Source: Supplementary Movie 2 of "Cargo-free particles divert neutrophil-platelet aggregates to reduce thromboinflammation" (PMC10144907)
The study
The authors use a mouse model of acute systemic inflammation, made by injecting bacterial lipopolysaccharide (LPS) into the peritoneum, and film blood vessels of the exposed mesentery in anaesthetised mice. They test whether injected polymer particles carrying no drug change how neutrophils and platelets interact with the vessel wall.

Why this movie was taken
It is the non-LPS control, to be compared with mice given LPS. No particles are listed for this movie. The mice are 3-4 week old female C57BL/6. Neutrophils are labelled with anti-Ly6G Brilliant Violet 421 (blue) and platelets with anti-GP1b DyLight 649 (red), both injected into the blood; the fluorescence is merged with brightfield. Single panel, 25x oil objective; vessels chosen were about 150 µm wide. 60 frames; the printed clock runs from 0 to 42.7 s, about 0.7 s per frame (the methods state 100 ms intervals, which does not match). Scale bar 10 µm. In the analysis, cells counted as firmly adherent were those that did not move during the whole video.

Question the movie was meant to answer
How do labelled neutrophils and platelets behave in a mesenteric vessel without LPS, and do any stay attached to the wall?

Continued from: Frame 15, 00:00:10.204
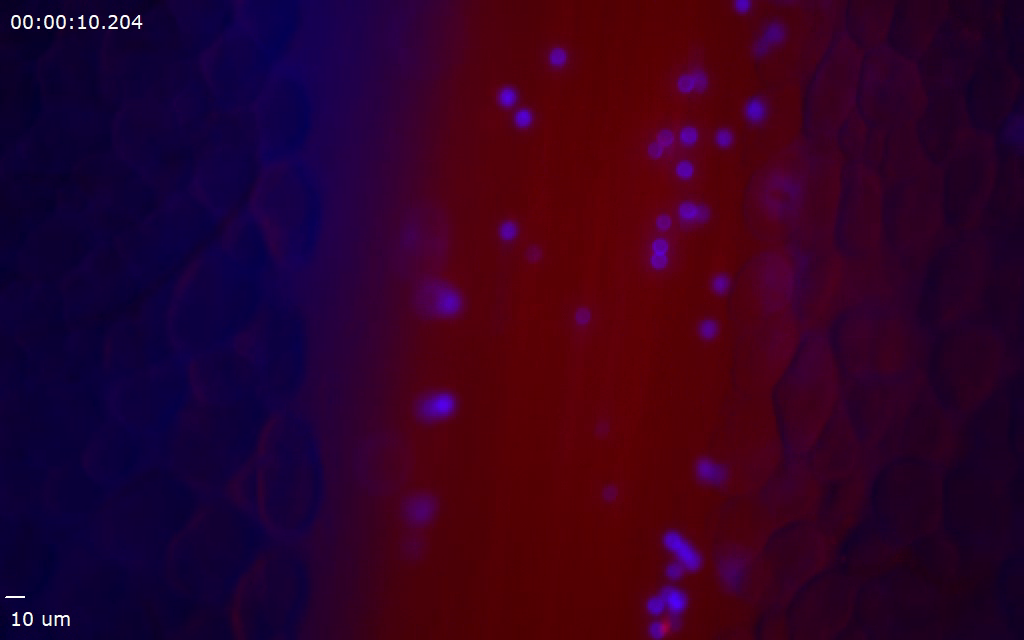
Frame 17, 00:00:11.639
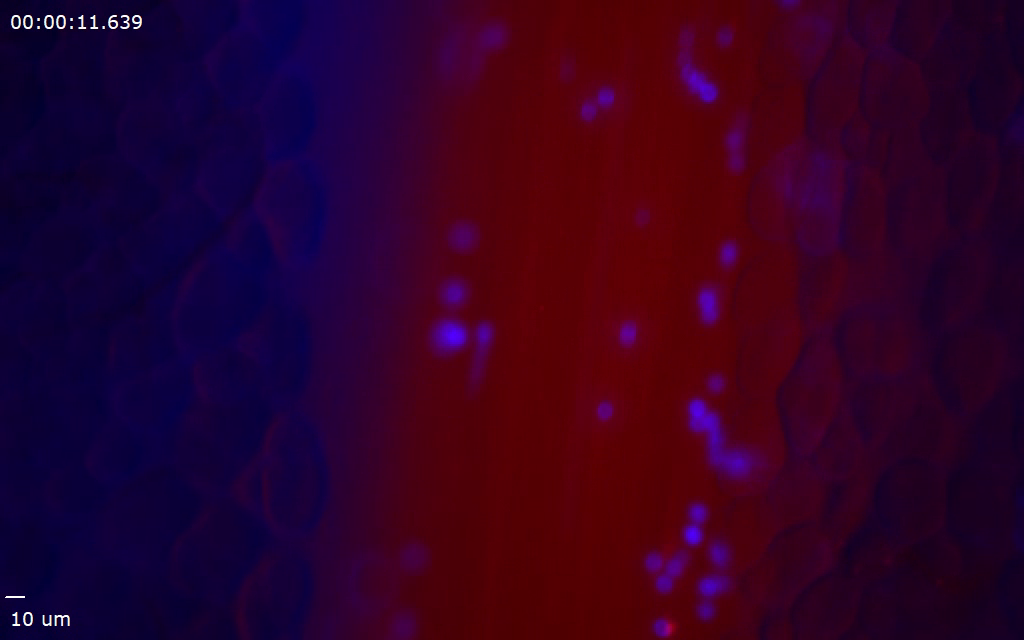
The neutrophils keep rolling or skipping along the vessel, and side-by-side cells move at very different speeds. A dim mid-vessel cell probably advances about 75 µm in each half of the interval (roughly 100 µm/s), while another covers about 50 µm (70 µm/s). That fast cell may be close to detaching, or travelling in faster flow farther from the wall. A close mid-vessel pair also seems to separate, from about 14 to over 40 µm apart, as expected if each cell's selectin bonds break independently.

Near one wall, a neutrophil carries a roughly 30 µm tail pointing upstream, while its neighbours stay round. It probably braked during the exposure, perhaps on catching the endothelium; a stretched membrane tether is less likely at that length. Beside it, a neutrophil lies within 2–3 µm of a position occupied 0.7 s earlier, either a brief pause or replacement.

The attached GP1b spot holds still with one neutrophil touching it, but I cannot tell whether that is the same cell as before. No firm arrest is established.

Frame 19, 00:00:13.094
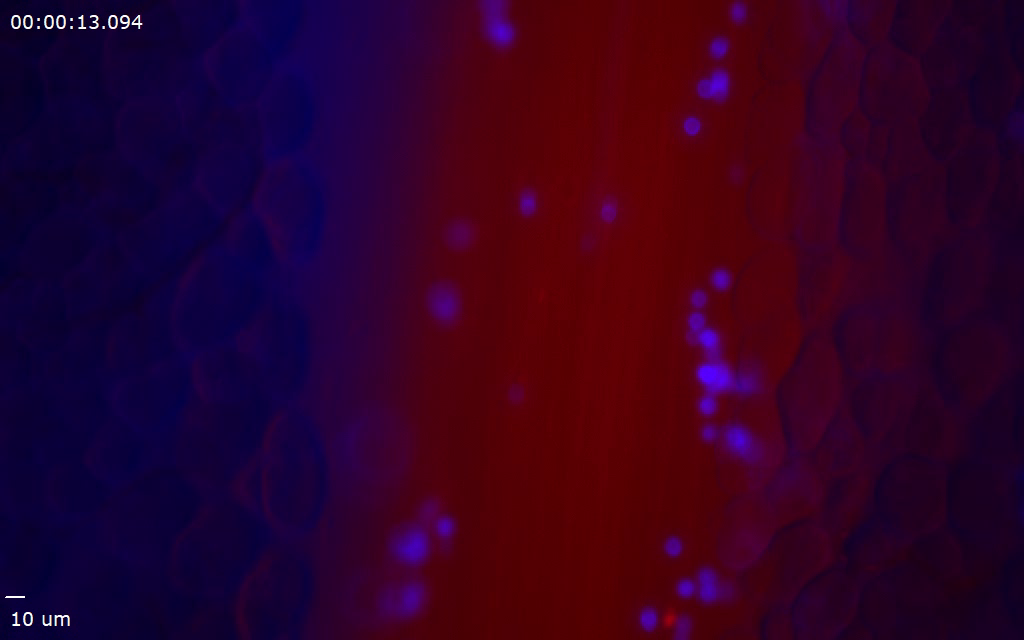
The neutrophils are rolling at two clear paces at once, slower along one margin than in mid-vessel. The dense marginal group probably advances about 20–23 µm in each half of the interval (roughly 30 µm/s), with a hazier cell at its edge keeping step. Meanwhile, one mid-vessel cell covers about 50 then 58 µm (70–80 µm/s), and another perhaps 80 µm in a single step. Flow is normally slower near a vessel's edge, so weaker drag or more selectin bonds could explain this; crowding may contribute.

Near the opposite wall, several slowly advancing cells are soon lost, perhaps released into faster flow or out of focus. Here a hazy neutrophil appears at nearly the same place (within about 2 µm) in three successive frames. It is the best candidate yet for a stop, but its brightness and sharpness change, so replacement remains likely.

The attached GP1b spot stays within about 5 µm while its neutrophil neighbours change again. Platelet contact still shows no lasting capture.

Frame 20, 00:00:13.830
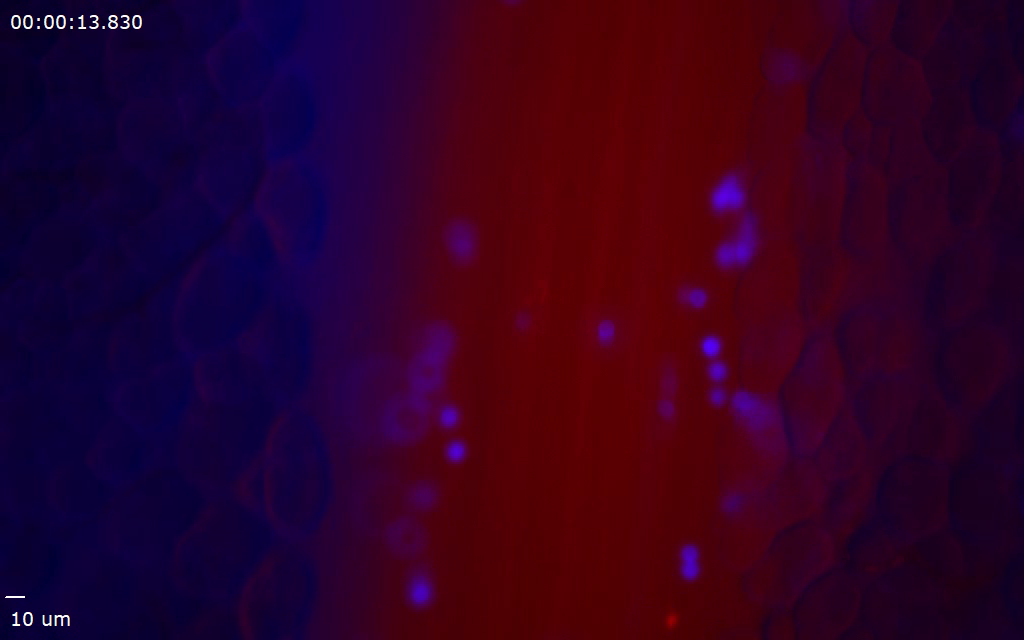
The neutrophils keep rolling, and the slow lane along one margin persists as the group there loosens. A bright neutrophil, two cells trailing it and a hazy neighbour appear to keep their order while advancing about 15–19 µm in 0.74 s (20–26 µm/s). Sustained slow rolling, with selectin bonds re-forming under the weaker drag near the edge, would explain this. A compact clump further downstream may have broken from the group, though that implies about 125 µm/s, so it could be unrelated.

The attached GP1b spot moves about 1 µm, but every neighbouring neutrophil has left. A close pair about 30 µm downstream may include former neighbours, so platelet contact again fails to hold them.

Near the opposite wall, one hazy neutrophil lies about 4 µm upstream of an earlier position, while the one behind it has gone. Since rolling cells do not move upstream, replacement is likelier than arrest; the earlier possible stop is not supported.

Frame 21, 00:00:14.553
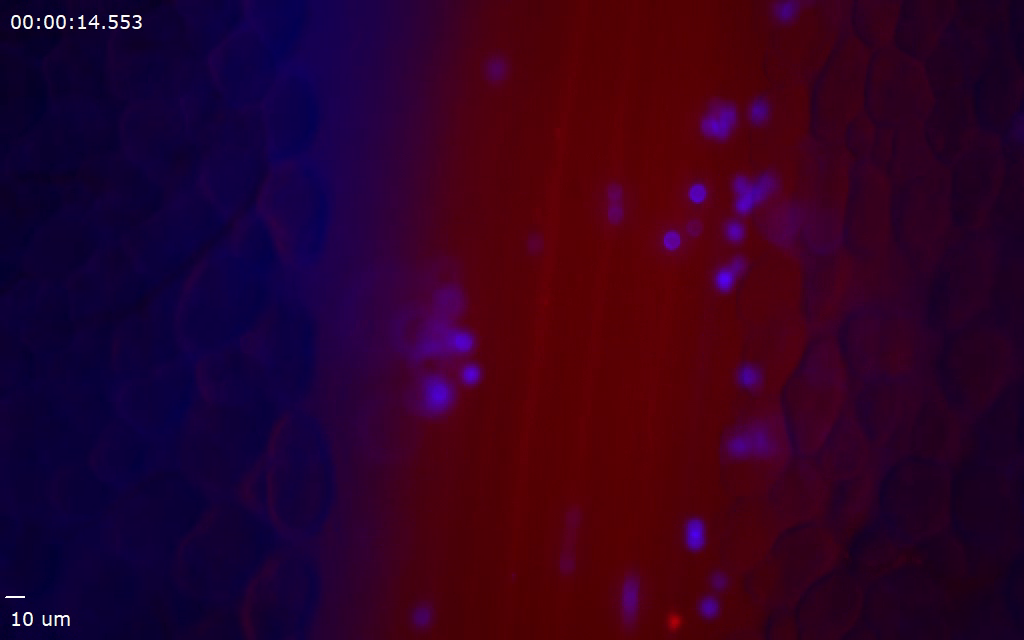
The neutrophils keep rolling, now at a shared moderate pace along one wall. A bright pair there keeps its spacing while advancing about 41 µm in 0.72 s (57 µm/s), and hazier neighbours probably keep step. A dim mid-vessel cell covers about 42 µm, also near 58 µm/s, so the wall cells are not always slower. Other mid-vessel neutrophils are drawn out along the flow, one to about 30 µm, beside round cells. They were probably in faster flow or bound less tightly.

Along the opposite wall, the bright cell and its two followers no longer keep their order where slow rolling would have put them. They may have sped up, or my earlier match was wrong, which weakens the claim of a sustained slow lane.

The attached GP1b spot moves about 1 µm, still with no neutrophil touching it, though two pass nearby. The close pair downstream advances only about 15 µm (21 µm/s) if it is the same pair: slow rolling, not firm arrest.

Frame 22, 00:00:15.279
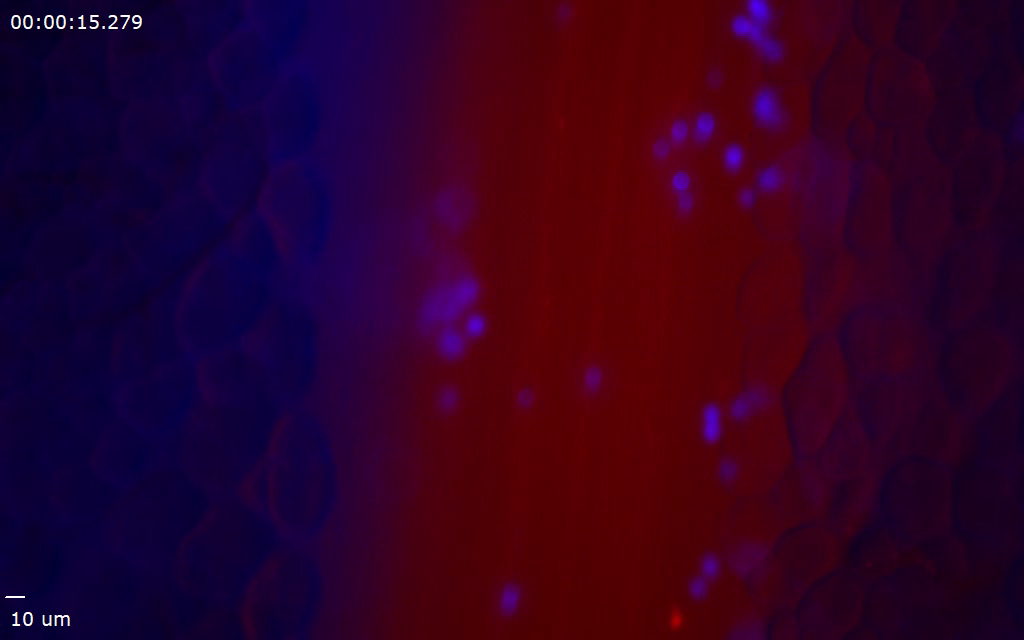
The neutrophils are still rolling, and groups along opposite walls keep quite different paces. On the wall opposite the attached GP1b spot, three bright neutrophils hold their arrangement while advancing together about 26 µm in 0.73 s (36 µm/s). On the spot's side, the close pair downstream probably covers about 58 µm (80 µm/s) with its spacing intact. That is much faster than the 21 µm/s I gave it last time, so it has either lost selectin bonds and skipped ahead or my earlier match was wrong. A single flow pulse does not easily explain such a difference; local bonding, or distance from the wall, fits better.

Two hazy neighbours beside the fast pair may have advanced only about 20 µm, again showing uneven braking. The cells farther downstream are too rearranged to match securely.

The GP1b spot shifts about 2 µm, and the nearest neutrophils lie roughly 20 µm away. Two of these sit near earlier positions, but they are displaced sideways, so replacement is as likely as slow rolling. Firm arrest is not supported.

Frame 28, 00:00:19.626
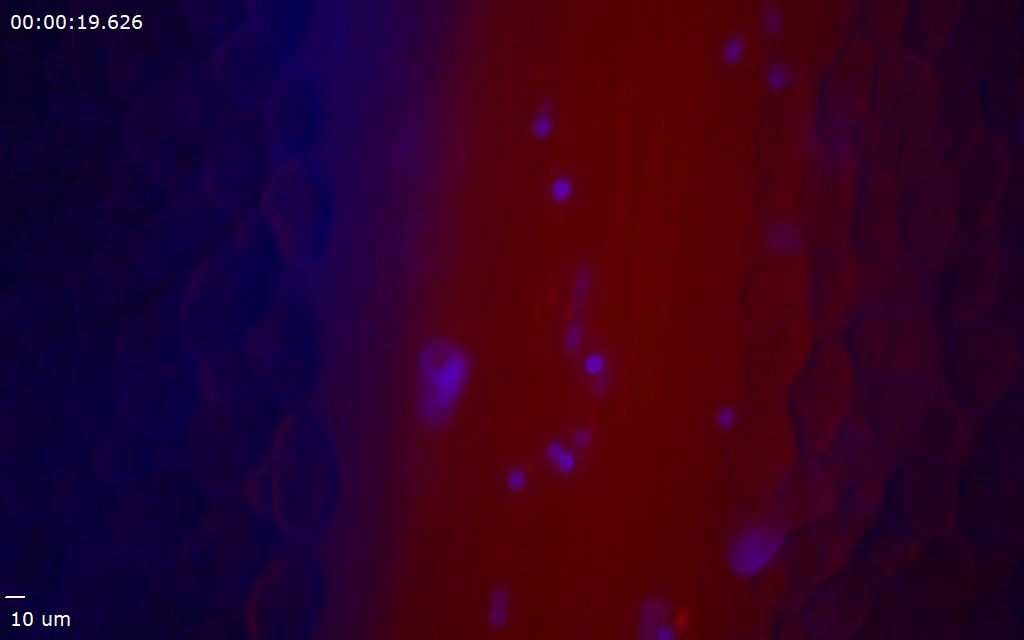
The endothelium is not accumulating neutrophils: they roll through and are only partly replaced, so dense groups along both walls have given way to a sparser stream. Flow probably surged at least twice on the way, because most cells were drawn out along the flow at 16.7 s and again at 18.9 s, while cells at 17.5–18.2 s were mostly round. Yet flow is not the whole story. One side-by-side pair probably advances together at about 65 then 52 µm/s, and in the last 0.7 s it apparently splits, with one cell covering roughly 60 µm and the other 30 µm. Selectin bonds breaking independently on each cell would explain this better than a shared flow pulse.

Near the wall on the attached GP1b spot's side, a hazy neutrophil signal recurs at nearly one place for about 1.5 s, then is gone. That may be a brief pause or successive cells; it is not firm arrest. The broad hazy groups now at both margins are probably rolling cells out of focus.

The GP1b spot moves about 3 µm with the tissue, and new neutrophils have arrived beside it. The faint mid-vessel GP1b signal also recurs, at a nearly fixed distance from the spot, supporting a second attached platelet, though neutrophils do not gather on it.

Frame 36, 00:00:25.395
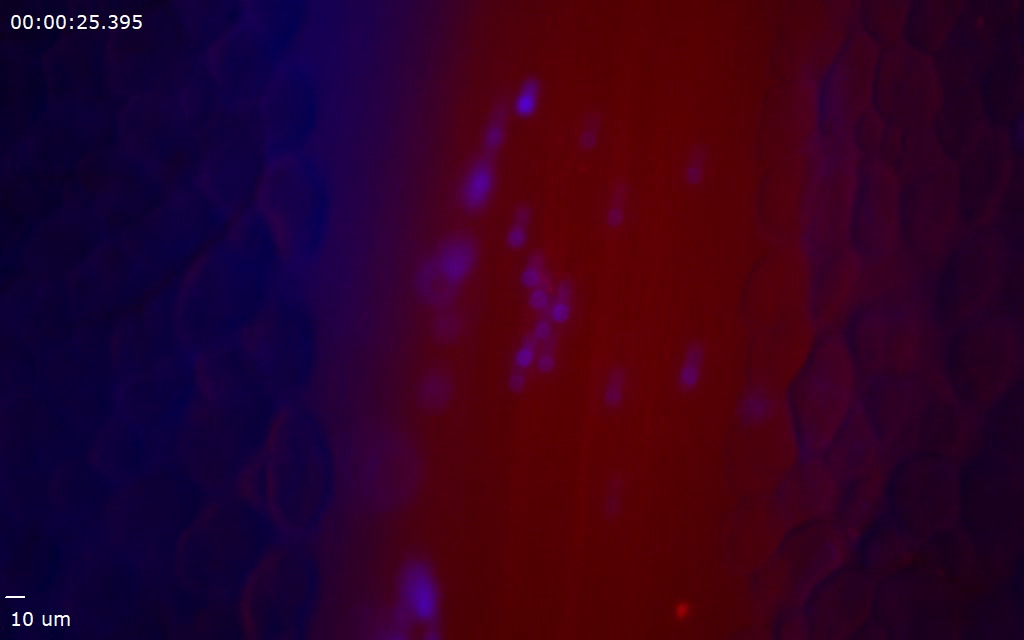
The neutrophils keep rolling through in waves. The sparser stream was temporary: a fresh, dense group entered along the wall opposite the attached GP1b spot. Several of its cells kept their arrangement while advancing about 35–44 µm in 0.7 s (roughly 50–60 µm/s), so this is renewed delivery, not accumulation. The out-of-focus cells at both margins also moved on, initially near 50 µm/s, supporting rolling at another depth.

Flow surges recur. Cells across the vessel were stretched at 21.8 s, round by 22.5 s, and stretched again from 24.7 s. Now most neutrophils, across the vessel's width, are bright at the upstream end with a faint tail downstream. They probably sped up together during the exposure, which is better evidence for pulsatile flow than my paired speeds. Bonding or distance from the wall must still matter: two recent matches differ, at about 45 and 60 µm/s.

The GP1b spot drifts several micrometres, probably with the tissue. A neutrophil touched it briefly, but none does now. The faint second GP1b signal is still there mid-vessel, clearest at 21.8 and 23.2 s and at much the same distance from the spot; it is harder to see now only because neutrophils crowd over it. A second attached platelet is therefore likely.

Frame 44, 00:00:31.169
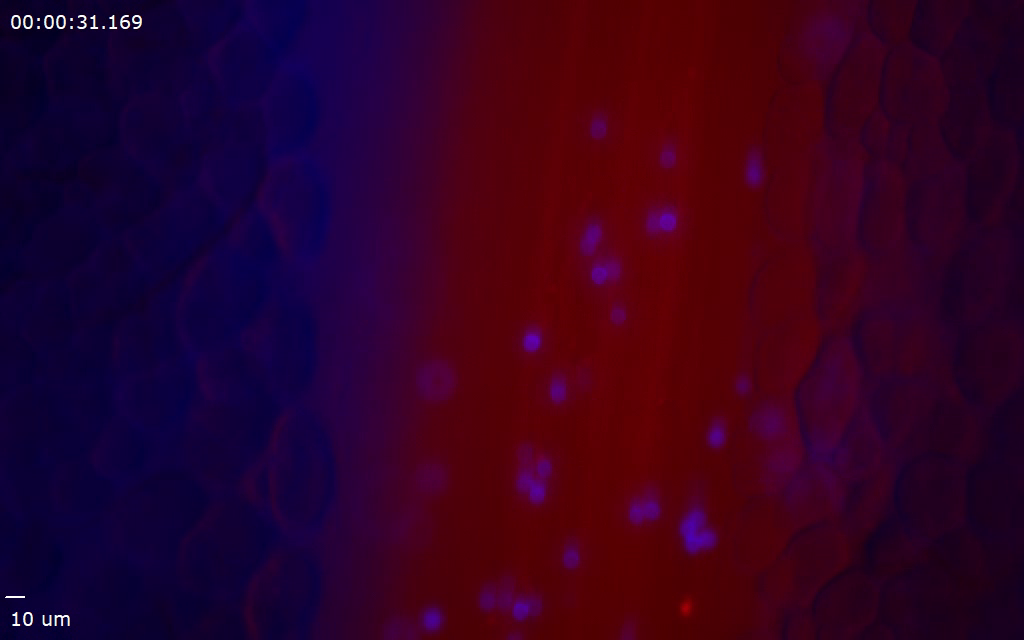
The endothelium is still passing neutrophils along in waves, not collecting them. The dense group cleared within about two seconds, leaving a sparse stream, and a fresh wave then arrived along both sides of the vessel. The stretching seen at 25.4 s had gone by 26.1 s, so that speed-up was brief; it returned at 29.7–30.4 s and is fading now, as repeated surges of flow would produce.

During the sparse phase the matches are easier. One neutrophil probably drew level with its neighbour in 0.7 s (about 80 versus 40 µm/s), which supports uneven braking by selectin bonds or unequal distance from the wall. Hazier marginal cells probably advanced at 30–40 µm/s, so they are also rolling.

A compact cluster of about five neutrophils now lies 30 µm downstream of the attached GP1b spot. It may have moved only about 9 µm in the last 0.7 s, but its arrangement changed: slow rolling or replacement, not firm arrest. It arrived within the last two seconds. The spot itself shifts only about 3 µm, probably with the tissue. Neutrophils touched it at 26.8 and 29.7 s, but none does now.

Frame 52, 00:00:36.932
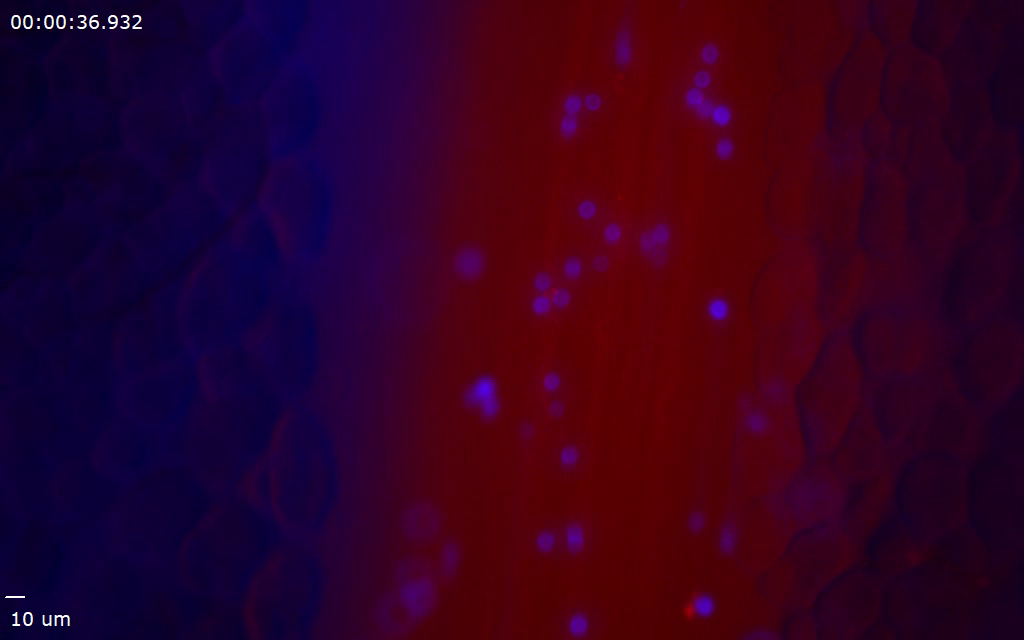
The endothelium has let another wave of neutrophils roll through without keeping any. A dense group passed along the wall on the attached GP1b spot's side, advancing as a body at probably 65–90 µm/s, then slower, perhaps 35–55 µm/s, by 34.8 s when its cells were round and close together; within about two seconds only a short chain was left. A mid-vessel pair kept its spacing at about 56 µm/s. In the last 0.7 s, one bright neutrophil near that wall probably covered just 20 µm (28 µm/s), so braking still differs between cells.

The cluster downstream of the spot left its place within 0.7 s, favouring replacement or release over the slow rolling I suggested.

Two neutrophils flanked the spot at 33.3 s; by 34.8 s none was near. Another touched it at 35.5 s, and the one touching it now is again a new arrival, so any P-selectin–PSGL-1 tether there is brief.

The faint mid-vessel GP1b signal remains at its place relative to the spot, as it has since early in the recording, and now looks brighter; three neutrophils surround it, perhaps only in passing.

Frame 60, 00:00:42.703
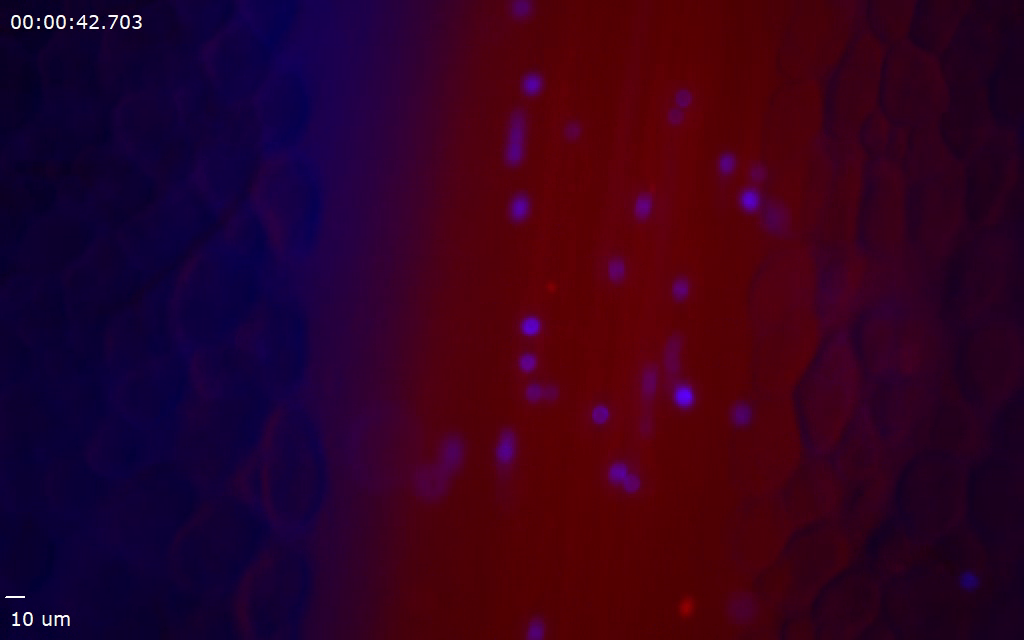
The neutrophils end the recording as they began, rolling through without arresting. A dense mid-vessel group probably advanced at 45–65 µm/s around 39 s, then left the middle nearly empty by 40.5 s before new cells refilled it. Without LPS, this endothelium apparently supports capture and short-lived bonds, probably through P-selectin, but I find no luminal neutrophil that stayed, so none meets the firm-adhesion criterion.

The attached GP1b spot holds its place to the end, yet its touching neutrophil had gone within 0.7 s. A later visitor probably rolled away at about 28 µm/s over two steps, so contact may slow cells without holding them. The faint mid-vessel GP1b signal also keeps its place as the surrounding neutrophils leave. It has been two to three times brighter since about 37 s while the first spot has not changed, so this second attached platelet has probably gained a neighbour or two.

The fat cells on the two flanks now stand about 15 µm farther apart than at the start, each side having moved as a block, so the vessel has probably widened slightly, by dilating or flattening.

Among the fat cells, another neutrophil travels away from the main vessel at 16–24 µm/s against nearly still tissue and reaches the route the first one took, strongly favouring capillary transit over crawling.

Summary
In this mesenteric vessel, probably a venule or small vein, blood delivers neutrophils (Ly6G) to an endothelium that slows them without stopping them. Neutrophils travelled along the wall throughout (0–42.7 s), mostly at about 30–80 µm/s where matches were credible. Unstimulated mouse mesenteric veins elsewhere gave about 60 µm/s for rolling leukocytes [PMC3919751]. This fits rolling on short-lived bonds, probably P-selectin to PSGL-1, although neither molecule was imaged; in mouse cremaster, surgery alone mobilises P-selectin and starts rolling [PMC4396399]. Pace varied between neighbours, as when a side-by-side pair apparently split (19.6 s), so local bonding or distance from the wall probably matters. Shared stretching along the flow came and went (about 5, 16.7, 18.9, 21.8, 25 and 30 s), suggesting repeated flow surges that add drag. From about 15 s, dense groups alternated with sparse stretches, with fresh waves near 25, 31 and 37 s, yet cells did not accumulate. Most platelet label filled the lumen as faint streaks, consistent with free flow. Two GP1b spots stayed attached, one bright and one faint, moving only within apparent tissue drift. Neutrophils repeatedly passed or touched the bright one, notably at 5.8 and 10.2 s, then left.

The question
Without LPS, neutrophils roll through, and I found none that stayed attached to the vessel wall throughout; no place in the lumen kept a neutrophil signal for more than about 4 s, even counting replacements. Most platelets flow freely, but one compact GP1b spot remains attached from start to end, and a second, fainter one is present from the first seconds and brightens after about 37 s. The movie answers partly. Absence of firm neutrophil adhesion for the full 42.7 s is well supported. Individual speeds and brief pauses are not, because cells often move as far between frames as they are spaced, and hazy marginal cells are hard to follow. In the study's LPS-only movie several neutrophils do hold their place throughout, so arrest would be recognised, but one vessel per condition cannot measure the effect of LPS, and this movie says nothing about particles.

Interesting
First, the bright attached GP1b spot receives repeated neutrophil visits, but individual contacts rarely seem to outlast 0.7 s, even when changing neighbours kept the site occupied (8.7–12.4 s). It may slow cells through platelet P-selectin, or they may simply pass. Confidence in its attachment is high, in tethering low. Faster imaging with P-selectin or PSGL-1 blockade, comparing speeds beside and away from the spot, would test this.

Second, neutrophils arrive in clustered waves. Neighbours may help capture one another, or upstream branches may release cells in bursts. Confidence is moderate for the waves, low for the cause. Longer recordings including upstream branches, with L-selectin blockade, could separate these explanations.

Third, two neutrophils among the fat cells move at about 6 µm/s (0–6.5 s) and 16–24 µm/s (39–42.7 s), and the second reaches the route of the first. This is too fast for crawling, so both are probably in a capillary. Confidence is fairly high. Labelling endothelium with anti-CD31 or filling plasma with dextran would show whether they are inside vessels.

